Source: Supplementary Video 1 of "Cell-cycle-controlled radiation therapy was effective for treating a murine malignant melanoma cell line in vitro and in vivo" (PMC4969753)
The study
The authors put the Fucci cell-cycle reporter into the mouse melanoma line B16BL6 and use it to ask how sensitivity to radiation relates to cell-cycle phase, and how the drug gemcitabine affects the cycle, in culture and in mice.

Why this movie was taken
It is part of the basic description of the Fucci-expressing B16BL6 line, under normal culture conditions, with no drug or irradiation mentioned. Living cells in a glass-bottom dish were kept at 37 °C and 5% CO2 in an incubator microscope. Red is mKO2-hCdt1(1–110), a probe for G0/G1; green is mAG-hGem(30–120), a probe for S/G2/M. The clone was chosen so that cells positive for both colours reflect early S phase. The grey image shows the cell bodies (probably transmitted light; the type is not stated). Single panel; one image every 15 min, with the printed clock running from 0:00:00 to 24:00:00 (h:min:s). Scale bar 50 µm.

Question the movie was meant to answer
How do the colours of individual cells change over time, and how do those changes relate to cell division?

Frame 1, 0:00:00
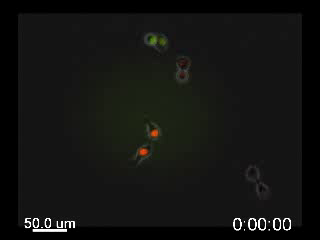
These B16BL6 melanoma cells carry two nuclear reporters whose levels are set mainly by timed destruction. From work on Fucci in other cells, SCF-Skp2 drives removal of the Cdt1 probe once S phase begins, while APC/C removes the geminin probe from late mitosis through G1. That scheme applies to hCdt1(30/120) and hGem(1/110) (PMC10958192), so the residue ranges listed here were probably exchanged. A cycling cell should accumulate mKO2-hCdt1 in G1, carry both probes briefly in early S, hold mAG-hGem alone through S/G2, and lose it around division. The movie tests whether single cells follow that order and whether division resets it.

The cells sit in four well-separated pairs, and partners match closely in reporter state, as expected if each pair is two sisters still nearly in step; their births were not seen. The central pair has strong nuclear mKO2-hCdt1 with a little mAG-hGem already present, and spread, tapered bodies, placing it late in G1 or at the border of S. The uppermost pair carries mAG-hGem, so it is in S/G2/M; its dimmer partner may retain some Cdt1 probe, which would suggest early S. The rounded, touching pair nearby has only faint mKO2-hCdt1, probably early G1 soon after division. The most distant pair shows neither probe: it may be newly divided, before Cdt1 probe builds up, or may express the reporters poorly. Later frames should distinguish these.

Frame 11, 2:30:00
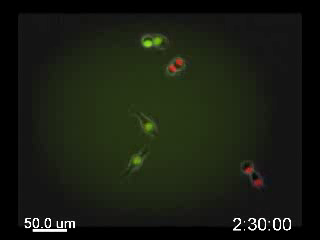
The central sisters cross from G1 into S phase without dividing. Their mKO2-hCdt1 falls while mAG-hGem builds up, giving mixed nuclei by about 1:15 and mostly geminin probe from about 1:45. Probably CDK activity and Emi1 have shut off APC/C-Cdh1, sparing geminin, while SCF-Skp2 removes the Cdt1 probe. The upper sister switches slightly ahead, so the pair is close but not locked in step. This prompt switch fits their orange tone at the start, compared with the purer mKO2 signal in the other pairs now.

The touching pair and the distant pair both steadily accumulate nuclear mKO2-hCdt1. The distant cells are therefore competent reporters that were probably newly born, not poor expressers. The uppermost pair gains mAG-hGem in both cells, consistent with progress through S; this rise precedes the late background haze in that channel. No cell divides, so the reset at mitosis remains untested.

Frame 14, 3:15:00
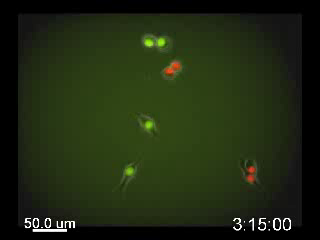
The central sisters finish the handover into S phase: by 3:15 their nuclei have lost the last mixed tone and carry mAG-hGem almost alone, so the Cdt1 probe is probably nearly gone, as expected once SCF-Skp2 stays active with APC/C-Cdh1 off. They stay spread and motile through this switch, the lower one migrating roughly 20 µm away from its sister.

The distant pair is still building up mKO2-hCdt1, in step, as in advancing G1. Its cells also change from rounded to spread, sending out thin processes while their nuclei draw closer, which fits re-attachment after a recent division. The touching pair brightens too, and looks more orange, but haze in the mAG channel rises and falls across the field, so this does not yet show S-phase entry.

The uppermost sisters now match in mAG-hGem. Their probe remains confined to compact nuclei, so despite their round shape neither appears to be in mitosis.

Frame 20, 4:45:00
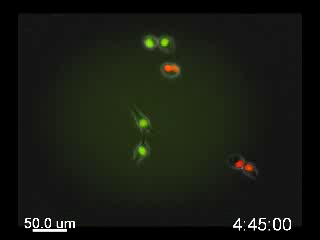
The touching pair is probably entering early S phase. Their nuclei turn progressively orange from about 4:00, and the mixed tone persists at 4:45 although the mAG-channel haze has fallen sharply. That favours real mAG-hGem accumulation over the haze I suspected earlier, with APC/C-Cdh1 probably shutting off before the Cdt1 probe is cleared. The nuclei now overlap inside one oval outline, so these may be tightly packed sisters or a single binucleate cell.

In the distant pair, the outer cell is orange by 4:45 to about the same degree as the touching pair, while its partner keeps nearly pure mKO2-hCdt1. The two lie side by side under the same haze, so the outer cell is probably first to approach S.

The central sisters remain in S/G2 with stable mAG-hGem. The lower one reverses its migration: it holds a process toward its sister, retracts the rear one, and pulls its body about 40 µm back within 45 minutes, probably by actomyosin contraction.

The uppermost pair is unchanged and nothing divides, so the mitotic reset is still untested.

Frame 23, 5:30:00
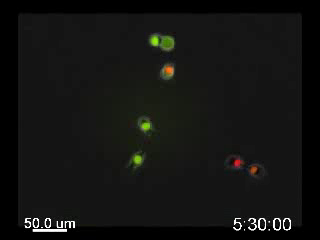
The right-hand cell of the uppermost pair enters mitosis, the first such entry in this movie. Its mAG-hGem stays in a compact nucleus through 5:15, then by 5:30 fills the whole rounded cell at lower intensity, as expected when the nuclear envelope breaks down and nuclear protein mixes with cytoplasm. The dimming is probably mostly dilution: geminin normally survives until APC/C-Cdc20 targets it around anaphase. Its partner keeps a nuclear signal, so the sisters are slightly out of step. This cell was the dimmer one at the start, so the early-S state I considered for it would put S phase and G2 together at about 5.5 h, which is plausible for a fast-cycling line.

The distant pair diverges: the outer cell becomes more orange even as haze fades, supporting S-phase entry, while its partner remains in G1. The touching pair keeps both probes, its nuclei now largely superimposed.

The upper central cell retracts its long processes and rounds up between 5:15 and 5:30, but its mAG-hGem remains nuclear, so this is probably motility-related contraction, not mitosis.

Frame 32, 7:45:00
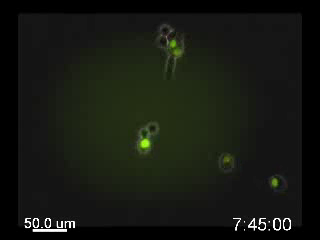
Mitosis now resets the reporter, three times. The uppermost sisters divide one after the other: the first has become two small cells without visible mAG-hGem by 6:00, when its partner's probe fills the rounded cell, and that partner yields two dark daughters by 6:15. One central cell, probably the upper, does the same between 7:30 and 7:45, leaving at most a faint trace. Loss within about 15 to 30 minutes is too complete for dilution or partitioning and fits APC/C-driven proteolysis from anaphase onward. The first four daughters still lack clear mKO2-hCdt1 at 7:45, supporting my reading of the initially dark distant pair as newborn.

The central cell's mAG-dominant phase lasted about 6 h, and its sister remains nuclear and undivided, so sisters drift apart in timing.

The touching pair completes most of its handover to mAG-hGem in sequence, one sister by 6:00 and the other by about 7:00. Their nuclei separate from 5:45, making two cells more likely than one binucleate cell. In the distant pair, the outer cell loses most of its Cdt1 probe by 6:00 and is mAG-dominant soon after. Its partner stays mKO2-positive until about 7:00, then its mKO2-hCdt1 drops to about a third by 7:45 with little gain in mAG-hGem, leaving a dim mixed nucleus in early S.

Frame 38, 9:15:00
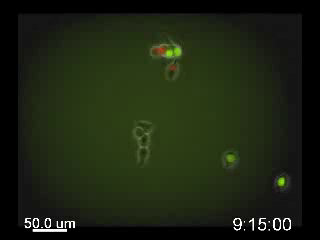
The second central sister now divides about 1 h 15 min after the first, completing the mitotic reset for that pair. Its mAG-hGem is nuclear at 8:15, spreads through the rounded cell from 8:30 to 8:45, then is gone by 9:00, when two dark daughters appear. Intact probe through nuclear envelope breakdown followed by abrupt loss again fits APC/C proteolysis near anaphase.

The uppermost daughters close the cycle: mKO2-hCdt1 emerges at about 8:00 in the cluster and 8:30 in the tapered daughter, roughly 2 h after birth, then strengthens, marking G1. The dark interval is probably the time needed to synthesise the Cdt1 probe and mature its fluorophore, with SCF-Skp2 low. The first central daughters flatten but stay dark at 1.5 h, consistent with this lag.

The distant pair's inner cell stays dim and mixed until about 8:45 before mAG dominates, so its mAG-hGem builds up slowly after the Cdt1 probe has fallen. The touching pair remains in S/G2.

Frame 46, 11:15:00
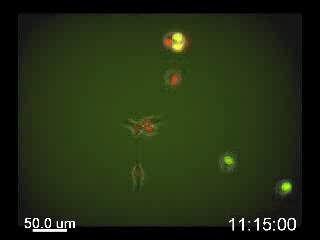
All four central daughters now enter a visible G1, so every division seen in this movie leads back to mKO2-hCdt1. In the upper group the probe appears faintly in one cell at 9:30 and a second by 10:00, about 2 h after the first central division. A third nucleus in that group and the departing tapered cell follow by about 11:00 to 11:15, about 2 h after the second. Crowding leaves exact sister assignments uncertain, but the recurring lag supports slow synthesis and maturation of the Cdt1 probe. The tapered cell migrates away, briefly trailing a thin process.

The uppermost daughters keep gaining mKO2-hCdt1 as G1 advances; the isolated one rounds up by 10:00 without losing its nuclear signal. The neighbouring touching pair turns from mAG-only to mixed by 11:15. Because the four cells have bunched tightly, this is probably G1 daughters stacked over or under them, not renewed early S; true Cdt1-probe reaccumulation in G2 remains possible.

The distant pair stays in S/G2.

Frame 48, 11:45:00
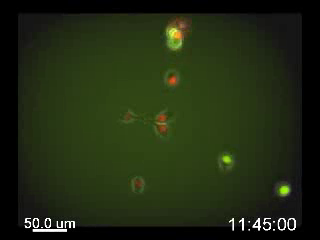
The lower cell of the touching pair reaches mitosis. Its mAG-hGem is in a compact nucleus until 11:30, then by 11:45 it is dimmer and spread through a rounded cell outline, as expected after nuclear envelope breakdown. No daughters are visible yet, and the remaining probe suggests APC/C-Cdc20 has not cleared geminin. The spread signal has no mKO2-hCdt1 in it, so the mixed tone seen earlier was probably overlap with the G1 daughters, and renewed early S is untenable for this cell. Its upper sister still has a bright compact signal, overlapped by an mKO2-positive neighbour, so it has not visibly entered mitosis.

The central daughters remain in G1 while dispersing. One cell pulls away from the other two, mostly by 11:30, to about 50 µm, with a thin process still extending between them. The remaining two stay closely apposed with stronger mKO2-hCdt1. The tapered cell withdraws its trailing process and shortens, showing active motility in G1. The distant pair stays in S/G2.

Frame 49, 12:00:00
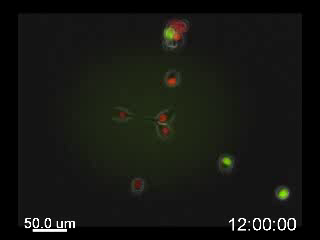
The lower cell of the touching pair passes the point where APC/C destroys geminin. Its mAG-hGem, still spread through the rounded body at 11:45, is gone by 12:00, leaving a dark outline with a bright internal arc that may be a new boundary between daughters, although two cells are not clearly resolved. The loss cannot be explained by the drop in background haze, because its sister and the distant pair keep strong signal. The upper sister's mAG-hGem is still bright and compact, smaller than a rounded mitotic cell, so it is probably still in G2. With the neighbour's overlap reduced, it shows nearly pure geminin probe, which also argues against a return of the Cdt1 probe in G2. These sisters, like the other pairs, are out of step.

The central daughters stay in G1. The separating cell moves several micrometres farther. The thin process joining it to the others cannot be followed across its middle, but its ends still reach toward each other, so whether it has parted is unclear. The distant pair keeps compact nuclear mAG-hGem, so it remains in S/G2.

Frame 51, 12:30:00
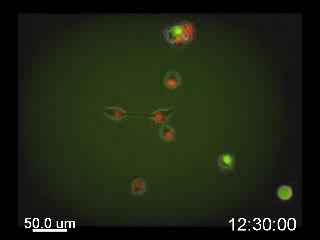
The outer cell of the distant pair enters mitosis. Its mAG-hGem is still compact and nuclear at 12:15, then by 12:30 fills the round cell evenly at lower intensity, so the nuclear envelope has probably broken down while APC/C has yet to destroy geminin. This comes about 6.5 h after its switch to mAG, close to the central cell's 6 h. Its sister, later into S phase, keeps a nuclear signal.

In the crowded group, the lower cell's progeny stay dark, while the upper sister retains a compact, bright mAG signal. It is therefore probably still in G2, at least 45 min behind its sister's entry into mitosis, although overlap limits certainty.

The central daughters keep moving in G1. The departing cell and its nearest neighbour are clearly joined by a fine continuous strand, so it survives their separation by about 60 µm. Their nuclei look more orange, but mAG-channel haze has risen across the field, so this is not evidence of S-phase entry.

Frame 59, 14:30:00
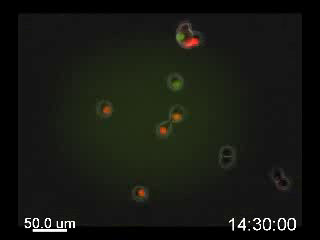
The daughters born in this movie now begin S phase of their own, so single cells can be followed from division through G1 to the next S. The isolated uppermost daughter, born near 6:00, loses most of its mKO2-hCdt1 between 13:00 and 13:45 and is mAG-dominant by 14:15, roughly 7 to 8 h after birth. This persists as haze falls at 14:30. A mixed nucleus in the crowded group makes a similar switch slightly earlier, though overlap makes its identity uncertain. One central daughter turns distinctly orange, probably early S; the others remain mainly mKO2-positive.

The last parental cells divide. The upper touching sister's probe fills its rounded body at 12:45 and is gone by 13:00, an hour after its sister's was lost. The outer distant cell has dark daughters by 12:45, with faint mKO2 perhaps emerging at 14:15. Its sister enters mitosis at 13:45, about 1 h 15 min later, and divides by 14:15, preserving much of their S-entry offset.

The central cells retract their long processes and round while keeping nuclear probe, so this is a shape change in interphase.

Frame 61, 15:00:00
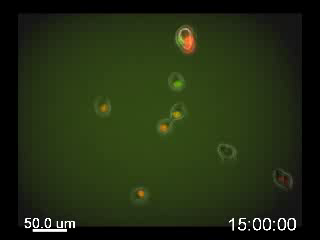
The outer distant cell's daughters now enter a visible G1: by 15:00 mKO2-hCdt1 appears in their nuclei, about 2 h 15 min after birth. This confirms the faint signal I suspected at 14:15 and repeats the lag seen in the other families. They also change from two rounded cells into a flatter, angular pair, probably re-spreading after division. The inner distant cell's daughters, born about 1 h 30 min later, remain dark as expected. The sharp boundary between them blurs from 14:45 and they become harder to separate, probably because the closely packed sisters shift or tilt against each other; their shared outline does not spread.

One of the two close central daughters advances through early S, its nucleus turning from orange to yellow. Haze in the mAG channel rises sharply, but this cell remains ahead of its adjacent neighbour under nearly the same haze, so the difference is probably real. The smaller shifts in the other central cells do not establish S-phase entry. The isolated uppermost daughter stays in S/G2. The crowded group compacts, its overlapping nuclei preventing reliable staging.

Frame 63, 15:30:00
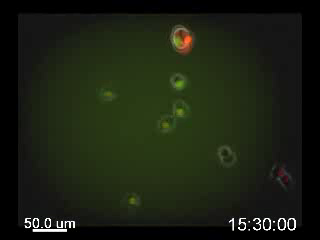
All four central daughters are now handing over from G1 into S phase, about 6 to 8 h after birth. The upper cell of the close pair, already in early S, leads through 15:15. The departing cell and the lower cell of the pair turn from orange to mixed by 15:15, and the tapered cell follows by 15:30, when all four nuclei are about equally mixed and dim. Each has lost more than half of its mKO2-hCdt1 in this interval or shortly before, while mAG-hGem has barely risen. mAG-channel haze falls meanwhile, and mKO2-hCdt1 stays bright in the crowded group, so this is probably real SCF-Skp2-driven loss of the Cdt1 probe with geminin spared. The departing cell also flattens and migrates roughly 20 µm, so motility continues through the switch.

In the crowded group, one mAG-positive nucleus now separates from at least two strongly mKO2-positive ones, so it holds cells in different phases. The outer distant daughters remain in G1. The inner ones are still dark about 1 h 15 min after division, and their two outlines can be told apart again.

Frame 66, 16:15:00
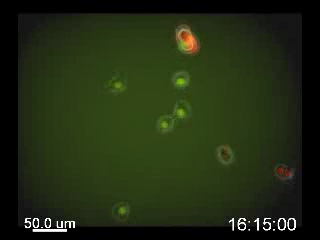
The central daughters are completing their handover into S phase. SCF-Skp2 has probably cleared most of the Cdt1 probe while geminin stays protected from APC/C-Cdh1. In the close pair, the lower cell moves from mixed to mostly mAG-hGem by 15:45 to 16:00, catching up with the upper. The two separated daughters also shift toward mAG, but the flattened one still looks mixed at 16:00 and yellowish at 16:15. mAG haze jumps by 15:45 and then holds fairly steady, so some of the early shift is optical. Both separated cells migrate about 20 µm during this switch.

The inner distant daughters begin a visible G1: mKO2-hCdt1 emerges faintly at 16:00 and clearly by 16:15, about 2 h after division, repeating the lag despite haze that would mask it. The outer distant daughters strengthen their mKO2 signal and draw into a compact, rounder pair, so their re-spreading was temporary. The crowded group remains mixed in phase, and the isolated uppermost daughter stays in S/G2.

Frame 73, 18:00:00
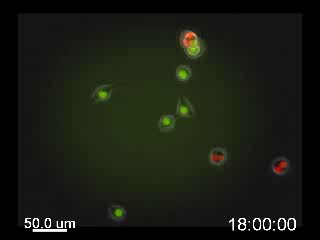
The central family completes its G1-to-S handover. All four daughters hold nearly pure nuclear mAG-hGem, and this persists when the mAG-channel haze drops at 18:00, so Cdt1-probe loss is real and not masked by haze. The flattened daughter, which was still yellowish at 16:15, is the last to finish, by about 18:00. It also migrates roughly 25 µm and elongates, trailing a fine process, so early S phase again does not stop motility.

Both distant daughter pairs advance in G1 as mKO2-hCdt1 strengthens. The inner pair remains dimmer, consistent with its later birth. The outer nuclei, clearly apart at 17:00, pack together inside one round outline by 17:30, probably because the sisters adhere tightly and spread poorly.

In the crowded group, a lower nucleus goes from mixed at 17:30 to mainly mAG-hGem by about 18:00, while its neighbour stays mKO2-positive. This may be S-phase entry, but shifting overlap could also expose a cell already in S/G2. No cell divides, and the isolated uppermost daughter remains in S/G2 nearly 4 h after its switch.

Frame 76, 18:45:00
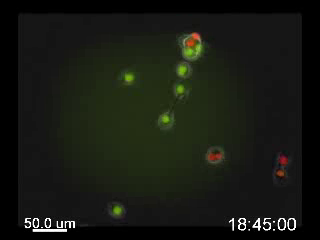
Both older families stay in S/G2 while the younger cells work through G1. All four central daughters and the isolated uppermost daughter keep compact nuclear mAG-hGem, and none divides. S/G2 does not stop migration. The flattened daughter reverses: it rounds up by 18:30 and moves about 45 µm back toward the side where its fine trailing process lay. A process left anchored behind it may have guided or pulled this return. The upper cell of the close pair moves about 30 µm away from its partner, leaving a thin strand drawn out between them.

The outer distant daughters loosen from their tight packing, and their nuclei are about 20 µm apart by 18:45. One looks more orange than the other from 18:30, roughly 6 h after birth, perhaps nearing S phase. Their inner cousins remain mKO2-positive.

The crowded group now resolves into two mKO2-positive and at least two mAG-positive nuclei. The latter probably include older uppermost daughters and the former the touching pair's later-born progeny, though overlap prevents firm lineage assignment.

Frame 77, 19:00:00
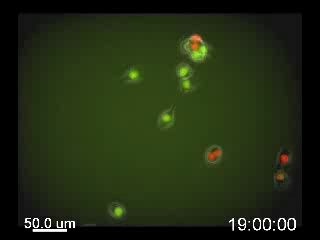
One outer distant daughter is probably entering early S phase about 6 h 15 min after birth, with APC/C-Cdh1 shutting off before SCF-Skp2 has cleared the Cdt1 probe. Its nucleus turns duller orange by 19:00, while its sister stays bright with mKO2-hCdt1. The mAG-channel haze rises sharply, but it should affect these neighbours similarly, so the difference between them supports the hint at 18:45. The sisters also move apart, from about 20 to 28 µm. The slight orange shift in the inner distant pair could be haze alone.

The central daughters stay in S/G2 and keep moving. The upper cell of the former close pair shifts about 10 µm to lie against the neighbouring mAG-positive cell. Its strand to its former partner cannot be followed along its whole length, but the partner keeps a tapered process pointing along the old path. That fits a strand thinned by stretching as well as one that has parted, and this frame cannot separate them. The crowded group keeps its two phases, and no cell divides.

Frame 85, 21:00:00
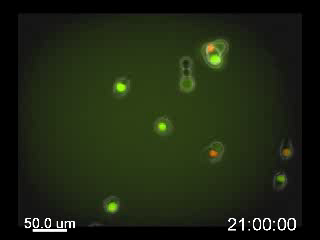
The second generation reaches its own mitoses, giving full birth-to-division cycles. The first is the isolated uppermost daughter. Its mAG-hGem spreads through a rounded body by 19:45 and is gone from two small daughters at 20:15, so the cycle took roughly 14 h, with about 6 h after the S switch. The adjacent central daughter stays nuclear until 20:30, then its probe is diffuse at 20:45 and 21:00, so it is in mitosis before geminin destruction. Its strand to its former partner is visible along its whole length from about 19:15 to 20:30 and goes only as the cell rounds at 20:45, fitting mitotic retraction, or thinning beyond detection.

The leading outer distant daughter finishes its switch to mAG, dim at first, and its sister turns orange by 21:00, well over an hour behind. One inner distant nucleus also enters S: its mKO2-hCdt1 fades through a faint mixed tone at 20:30 to weak mAG-hGem by 21:00, while its sister stays orange. SCF-Skp2 probably clears most of the Cdt1 probe before geminin has accumulated far, as in the other families. A nucleus in the crowded group fades from mKO2 too, though overlap or focus could contribute.

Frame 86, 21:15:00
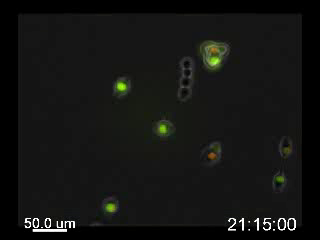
The first central daughter completes mitosis, and APC/C has probably destroyed its geminin probe at anaphase. Its mAG-hGem, still diffuse through the round cell at 21:00, is gone at 21:15, when two dark daughters with a sharp boundary join the two newborn cells alongside in a row of four. Falling mAG-channel haze cannot explain this, because the other central daughters keep bright nuclei. Born near 7:45 or 9:00, this cell took roughly 12 to 13.5 h to divide, with about 5.5 h after its S switch.

The clearer background also shows S-phase entry in younger cells. The inner distant nucleus that had faded now carries faint mAG-hGem, supporting Cdt1-probe clearance before much geminin accumulates. Its sister is orange and losing mKO2-hCdt1, so it is probably following into early S. The lagging outer distant daughter turns from orange to olive despite less haze, so its handover is real. In the crowded group, a nucleus beside the mKO2-positive one also looks faintly mAG-positive, but overlap limits confidence.

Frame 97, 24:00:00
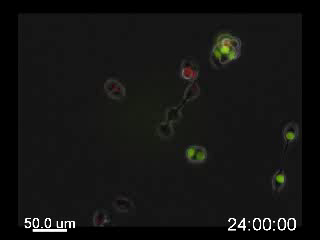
The second-generation divisions finish across the central family, repeating the order: mAG-hGem disperses in mitosis, disappears, and mKO2-hCdt1 returns. Two central daughters have divided into dark pairs by 21:45. The last keeps nuclear mAG until 22:00, holds it diffuse at 22:15 and 22:30, and has two dark daughters by 22:45, as expected if APC/C spares geminin until anaphase. These cells took roughly 12 to 15 h from birth to division. A strand links this last cell to the lowest of the row of newborns from about 21:45 to 22:15. It is interrupted as the cell rounds and links the new daughters by 23:00, so the connection is regained after division on either side.

mKO2-hCdt1 emerges in the row of newborns from 22:30 and, by 24:00, faintly in the pairs born near 21:45. The youngest pair stays dark, again fitting a lag of about 2 h.

The inner distant sisters reach mAG by about 22:15 to 23:00, roughly 8 h after birth, and the lagging outer cell by 24:00. They are therefore in S/G2, with Cdt1 probe probably cleared. In the crowded group, dark cells appear beside the mAG-positive ones from 22:30, probably from a division, though overlap prevents tracing the parent.

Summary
B16BL6 cells report cell-cycle phase through timed protein destruction. From earlier Fucci work, SCF-Skp2 removes the Cdt1 probe from S phase, and APC/C removes the geminin probe from late mitosis through G1 (PMC10958192). Eight cells in four pairs began in different states. The central sisters, at the G1/S border from the start, passed from mKO2-hCdt1 through a mixed state to mAG-hGem by about 1:45 to 3:15. The first divisions followed near 6:00, and all eight starting cells had divided by about 14:15. During mitosis mAG-hGem spread through the rounded cell, then vanished within about 15 to 30 minutes in most traceable divisions. Daughters stayed dark for about 2 h before mKO2-hCdt1 emerged.

Traceable daughters entered S phase roughly 6 to 8 h after birth, some later, and spent about 5.5 to 7 h from the switch to division. The isolated uppermost daughter and the four central daughters divided again between about 20:15 and 22:45, giving cycles of about 12 to 15 h. At 24:00, central-family newborns are dark or regaining mKO2-hCdt1, while the distant daughters carry mAG-hGem. Cells migrated in both G1 and S/G2.

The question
The movie answers this clearly for isolated cells. Each follows one order: mKO2-hCdt1, a mixed state, mAG-hGem alone, mitosis, a dark interval, then mKO2-hCdt1 again. Every traceable division started from a mAG-positive cell and gave mAG-negative daughters. The central family shows this best: mKO2 at 0:00, newborn daughters beside their mAG-positive aunt at 7:45, mKO2 at 12:30, mAG at 18:00, and dark or faintly mKO2-positive progeny at 24:00. The outer distant cell at 12:30 shows dispersed geminin probe before its loss.

The answer is only partial in the crowded group, where overlap hides lineages. The movie has no independent S-phase marker, so phase assignments rest on the reporters.

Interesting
1. Newborn cells lack both signals for about 2 h. This recurred across families, so I am confident of the lag. It probably reflects Cdt1-probe synthesis and mKO2 maturation, and such cells could be miscounted as reporter-negative. Other Fucci reporters of this type also fail to label early G1 (PMC13705591). A faster-maturing Cdt1 probe would test the maturation part.

2. The G1-to-S handover has two speeds. In isolated cells mAG-hGem first rises a little, turning nuclei orange. mKO2-hCdt1 then falls to about a third within roughly 30 to 60 min, as in the inner distant cell from 7:00 to 7:45, while mAG-hGem hardly changes; mAG-hGem builds for hours afterwards. APC/C-Cdh1 shutdown therefore probably precedes a sharp switch to Cdt1-probe destruction. No Cdt1 probe clearly returned before mitosis in isolated cells, which favours SCF-Skp2 over CUL4-Ddb1 control. Confidence is moderate, because the displayed intensities are uncalibrated. PCNA foci with calibrated single-channel intensities would test it.

3. Fine strands joined separated cells, as at 12:30. One disappeared when its cell rounded for mitosis at 20:45, and a strand linked a daughter to the same partner by 21:45. They could be retraction fibres, persistent intercellular bridges or open membrane tubes. I am fairly sure of the strands but not of their type. Actin, tubulin and midbody labels, plus dye transfer, would distinguish them.

